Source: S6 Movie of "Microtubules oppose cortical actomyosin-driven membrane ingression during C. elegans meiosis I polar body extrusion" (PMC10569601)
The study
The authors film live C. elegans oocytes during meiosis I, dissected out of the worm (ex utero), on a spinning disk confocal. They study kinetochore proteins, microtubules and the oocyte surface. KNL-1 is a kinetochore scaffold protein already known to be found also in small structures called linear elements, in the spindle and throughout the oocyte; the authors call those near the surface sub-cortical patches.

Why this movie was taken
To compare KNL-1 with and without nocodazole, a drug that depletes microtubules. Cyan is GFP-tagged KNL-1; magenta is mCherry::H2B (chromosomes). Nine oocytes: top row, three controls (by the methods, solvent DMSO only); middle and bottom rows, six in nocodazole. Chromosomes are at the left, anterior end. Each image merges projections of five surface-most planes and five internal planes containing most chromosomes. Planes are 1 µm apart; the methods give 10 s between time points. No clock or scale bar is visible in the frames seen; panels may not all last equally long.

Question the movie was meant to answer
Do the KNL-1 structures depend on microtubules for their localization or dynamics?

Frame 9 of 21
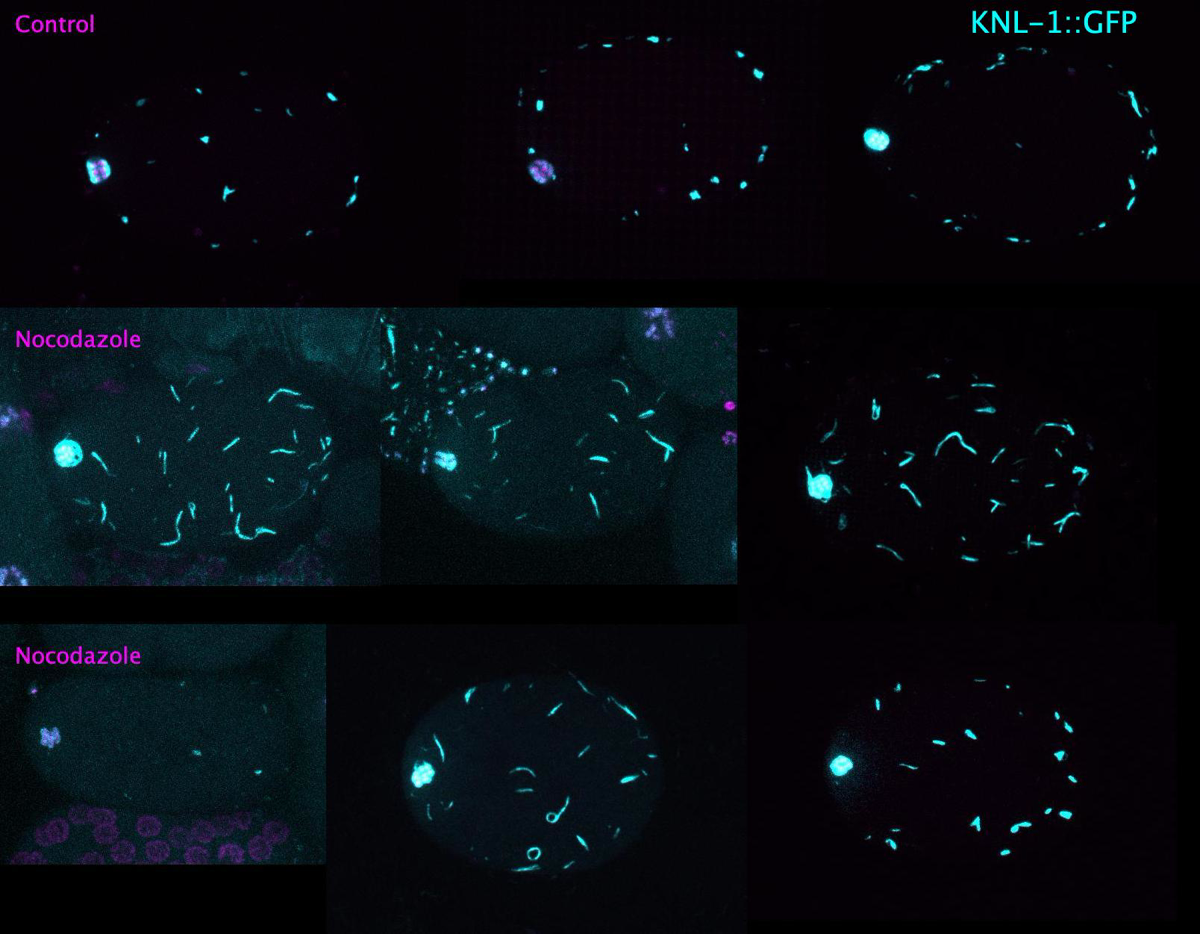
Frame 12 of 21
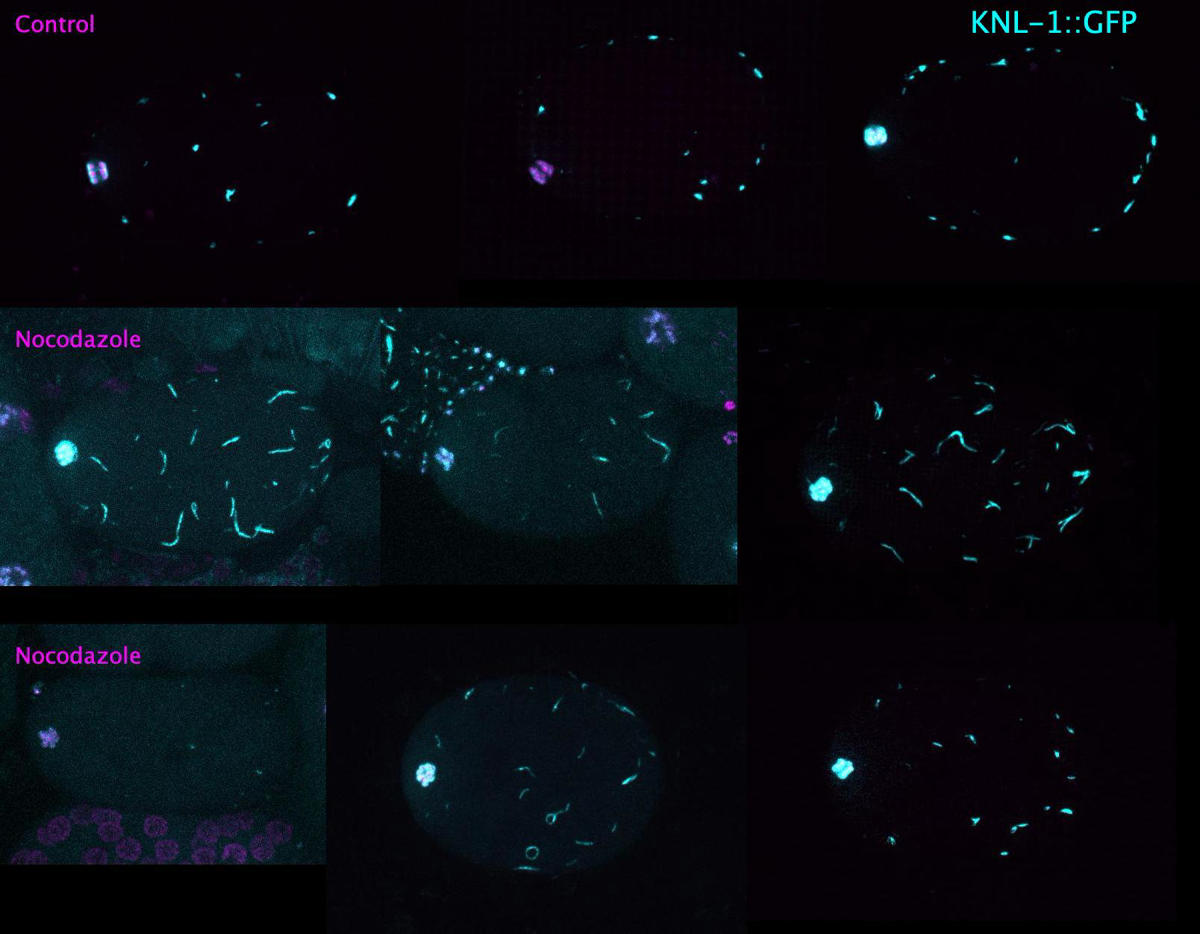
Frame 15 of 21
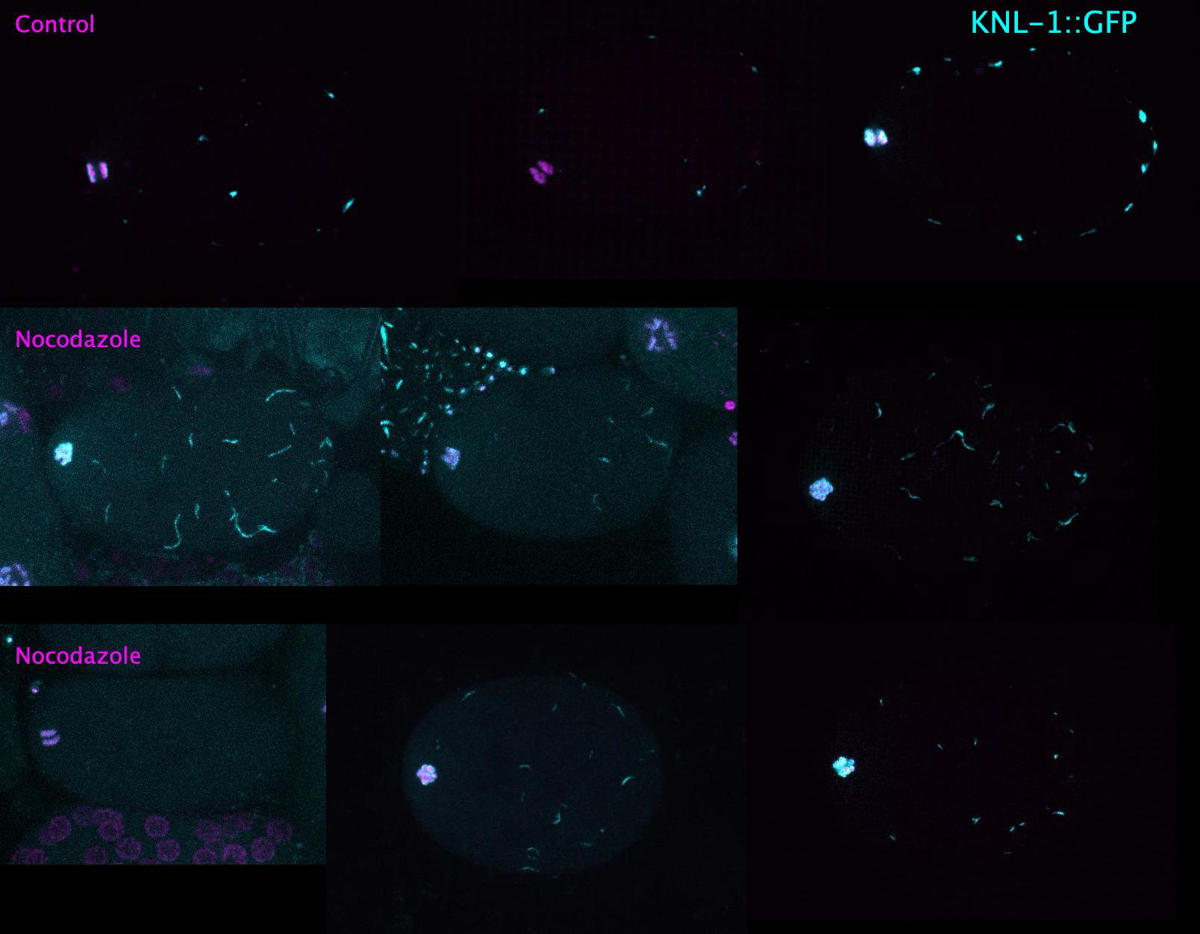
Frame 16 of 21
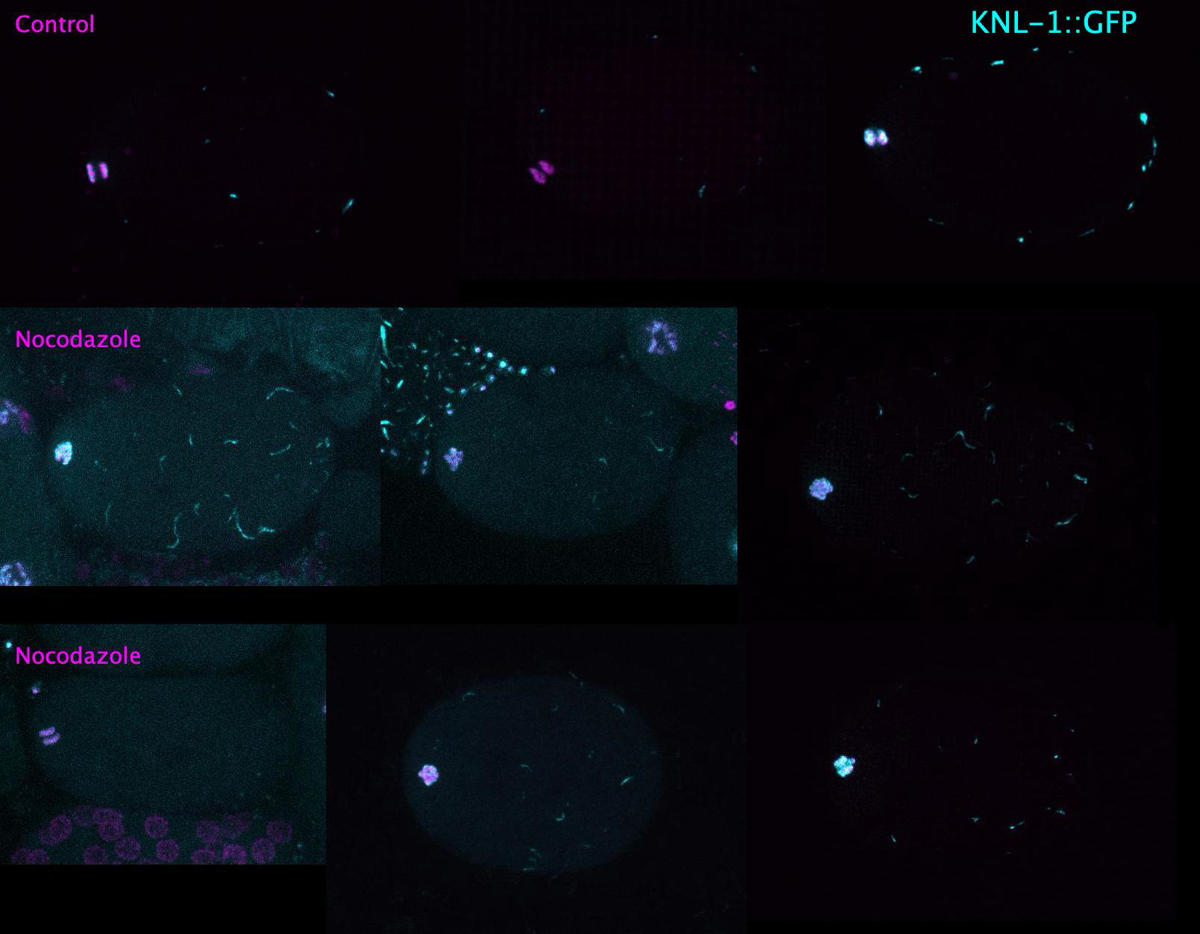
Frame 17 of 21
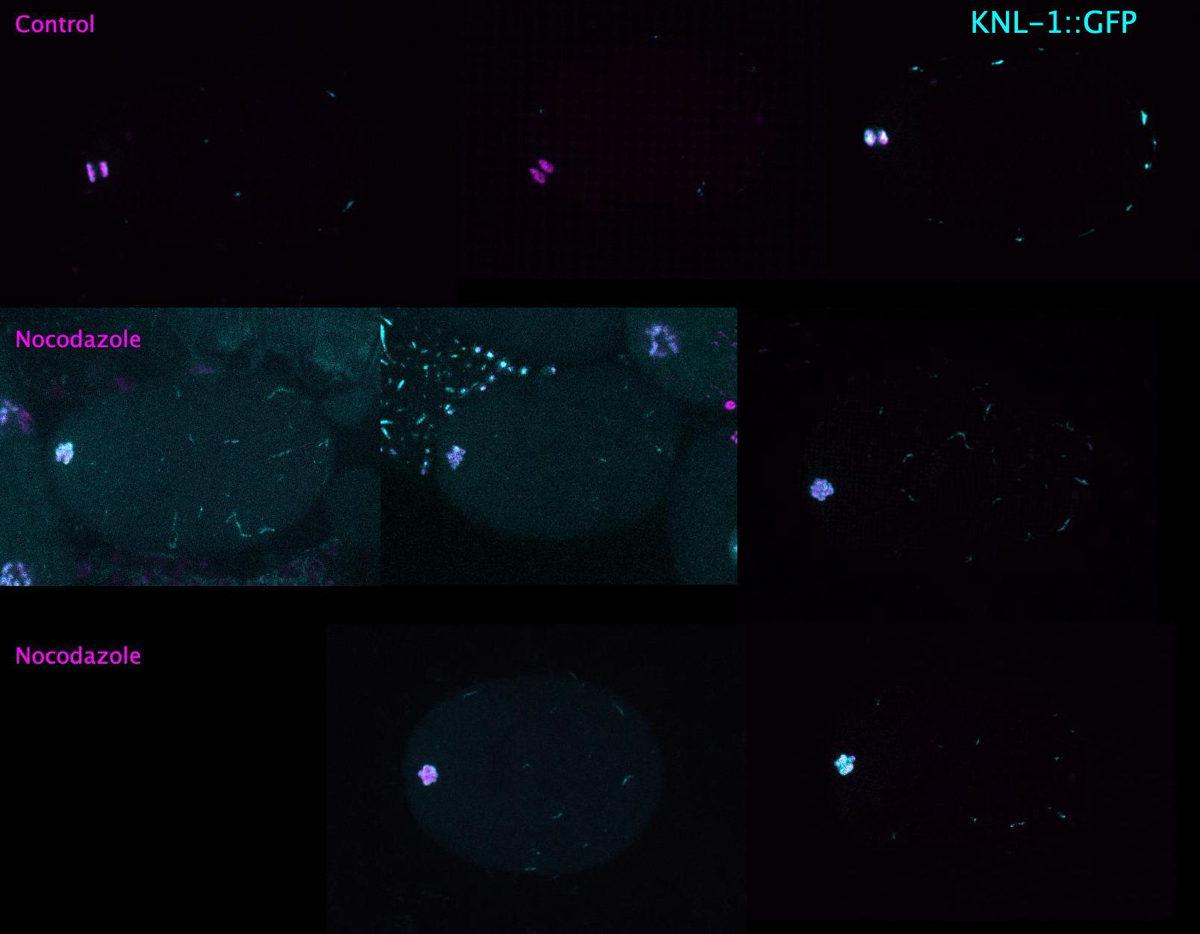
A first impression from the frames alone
Surface KNL-1 may clear from the chromosome end toward the posterior. Seen: the last visible patches tend to be far from the chromosomes. In the second drug oocyte, rods near the chromosomes fade by about frames 10-12 while posterior rods remain to about frames 15-16. The third control's last patches (frames 16-20) line its posterior edge. The third drug oocyte's late remnants, and those of the patch-poor oocyte (frames 9-11), lie mid-cell to posterior. Inference: a disassembly signal could spread from the chromosomes or anterior cortex without an intact microtubule network, for example a diffusing phosphatase or a local fall in CDK-1 activity. Confound: posterior patches are often larger or denser at the start, so they could simply last longer. The first drug oocyte, whose rods fade almost together, fits poorly.

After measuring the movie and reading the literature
Surface kinetochore-protein rods vanish nearest the chromosomes first
In six of six worm eggs treated with a microtubule drug, rods of the kinetochore protein KNL-1 under the cell surface broke down about half a minute earlier in the third of the egg nearest the chromosomes than in the farthest third, a difference that rod size and brightness do not explain.

Linear elements are rods of outer-kinetochore proteins scattered under the oocyte surface; they vanish as meiosis I enters anaphase. The source of any order could not be tested here: chromosomes always sit at the anterior end and no signalling reporter was filmed. One needed test also came out mixed: taken oocyte by oocyte, the order within the far part is flat in N1 and reversed in N4.

What is seen is that rods nearest the chromosomes start to go first. In six of six nocodazole oocytes the near third reaches half-loss 2.4-3.0 frames before the far third, about 24-30 s at 10 s per frame. All nine combinations of threshold and exclusion radius agree in sign. Among single patches, half-loss comes 3.2 frames later per oocyte length after allowing for starting intensity, peak and edge position (n=127, p=0.0005); unsaturated patches agree, and transverse position has no effect. The 75%, 50% and 20% times shift together while decay duration does not change, so the start is delayed; larger rods simply lasting longer would not do this.

Whether the order is graded is less sure. Beyond 70 px the pooled slope is 2.0 and survives leaving out any oocyte, but only five of six are positive and two individually significant; beyond 120 px it depends on N3. A linear distance term nevertheless describes the data better than a near/rest step.

Controls lean the same way: two of three by thirds, none significant alone, with no detectable difference from drug (interaction p=0.50). In S1 and S2 the near third leads in eight of nine ex utero channels, but two are weak, S2b CLS-2 is reversed, and only two of nine patch correlations are significant while three are negative.

The cause is inference. A faint KNL-1 haze rises around the chromosomes during loss in four of six drug oocytes, consistent with local release from rods or kinetochores. Separase leaves linear elements under APC/C control, and CDK1 inhibition detaches the expanded kinetochore domain in human cells. A spreading exit signal fits; so do an early-clearing class of rods near the chromosomes and a fixed anterior-posterior difference.

The paper says only that rods dissipate by anaphase B, and no opened figure plots KNL-1 in nocodazole. The nearest paper, PMC13245919, describes disassembly without spatial order in the passages read. New here is the distance-ordered start. Starfish oocytes have a CDK1-ordered wave from the opposite end.

Decisive test: raw volumes every 1-2 s with the spindle displaced and a cyclin B or securin reporter.

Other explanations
1. Larger, brighter posterior patches last longer. Against: covariates, unsaturated subset, unchanged decay duration. For: intensity rises with distance in N6, N2 and C2 (rho 0.50, 0.41, 0.42). As whole explanation 0.06.
2. Display clipping or threshold. Against: N1, N2, N4, N5 have no patch peak above 245 and still lag; nine settings agree. 0.03.
3. Two populations: a chromosome-adjacent class clears early, the rest together. For: N1 flat and N4 reversed at long range, N5 middle equals far. Against: pooled slope beyond 70 px survives leave-one-out; a step adds nothing to a linear term. 0.3.
4. Fixed anterior-posterior difference (cortex, sperm end) not arising at chromosomes. Distance outperforms the long axis, but the two are nearly collinear, so it stands. 0.15.
5. Near rods give KNL-1 to the kinetochores or merge into the spindle. Could add to the near lag, not the long-range one. 0.1.
6. Focus, tilt, bleaching, uneven light. Against: time shift rather than rate change, flat transverse control, panels rotated to a common axis. 0.03.

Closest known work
Nearest: PMC13245919 (opened, keyword passages). Same structures; CZW-1 disperses and linear elements disassemble in anaphase I before exocytosis; long rods can form without microtubules in APC/C-arrested cells. What is left as new: that loss is ordered by distance from the chromosomes, with a delayed start, in microtubule-depleted oocytes.
PMC10760073 (opened): separase and securin leave kinetochore structures at spindle and cortex around anaphase onset, APC/C-dependent. No near-far comparison of cortical elements in the passages read.
PMC5636809 (opened): starfish CDK1-cyclin B gradient orders a contraction wave, unaffected by nocodazole. Same idea, opposite direction, different readout.
PMC6224608 (opened): RZZ filaments; CDK1 inhibition detaches the expanded kinetochore domain in human cells. No spatial order.
PMC6706241 (abstract only): Aurora B-CDK1 spatial control of mitotic exit; related concept.

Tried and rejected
First band script returned nothing, probably a timeout; redone. Absolute last-visible time was weaker (N1 rho 0.13, N4 0.21, controls 0.14-0.24, none of these significant) because it mixes in brightness. Peak-based half-loss is positive in all six nocodazole oocytes but not significant in N1 and N4. First S2 analysis was contaminated by labels and moving chromosomes and stopped on an error; redone. Tracks that jump to neighbours were removed; this lowered the adjusted nocodazole slope from 4.3 to 3.2 and the control slope from 5.8 to 3.8. 'Clearer in drug than control' was tested and dropped: interaction p=0.50. A fully graded order in every oocyte was tested and dropped: N1 flat, N4 reversed at long range.

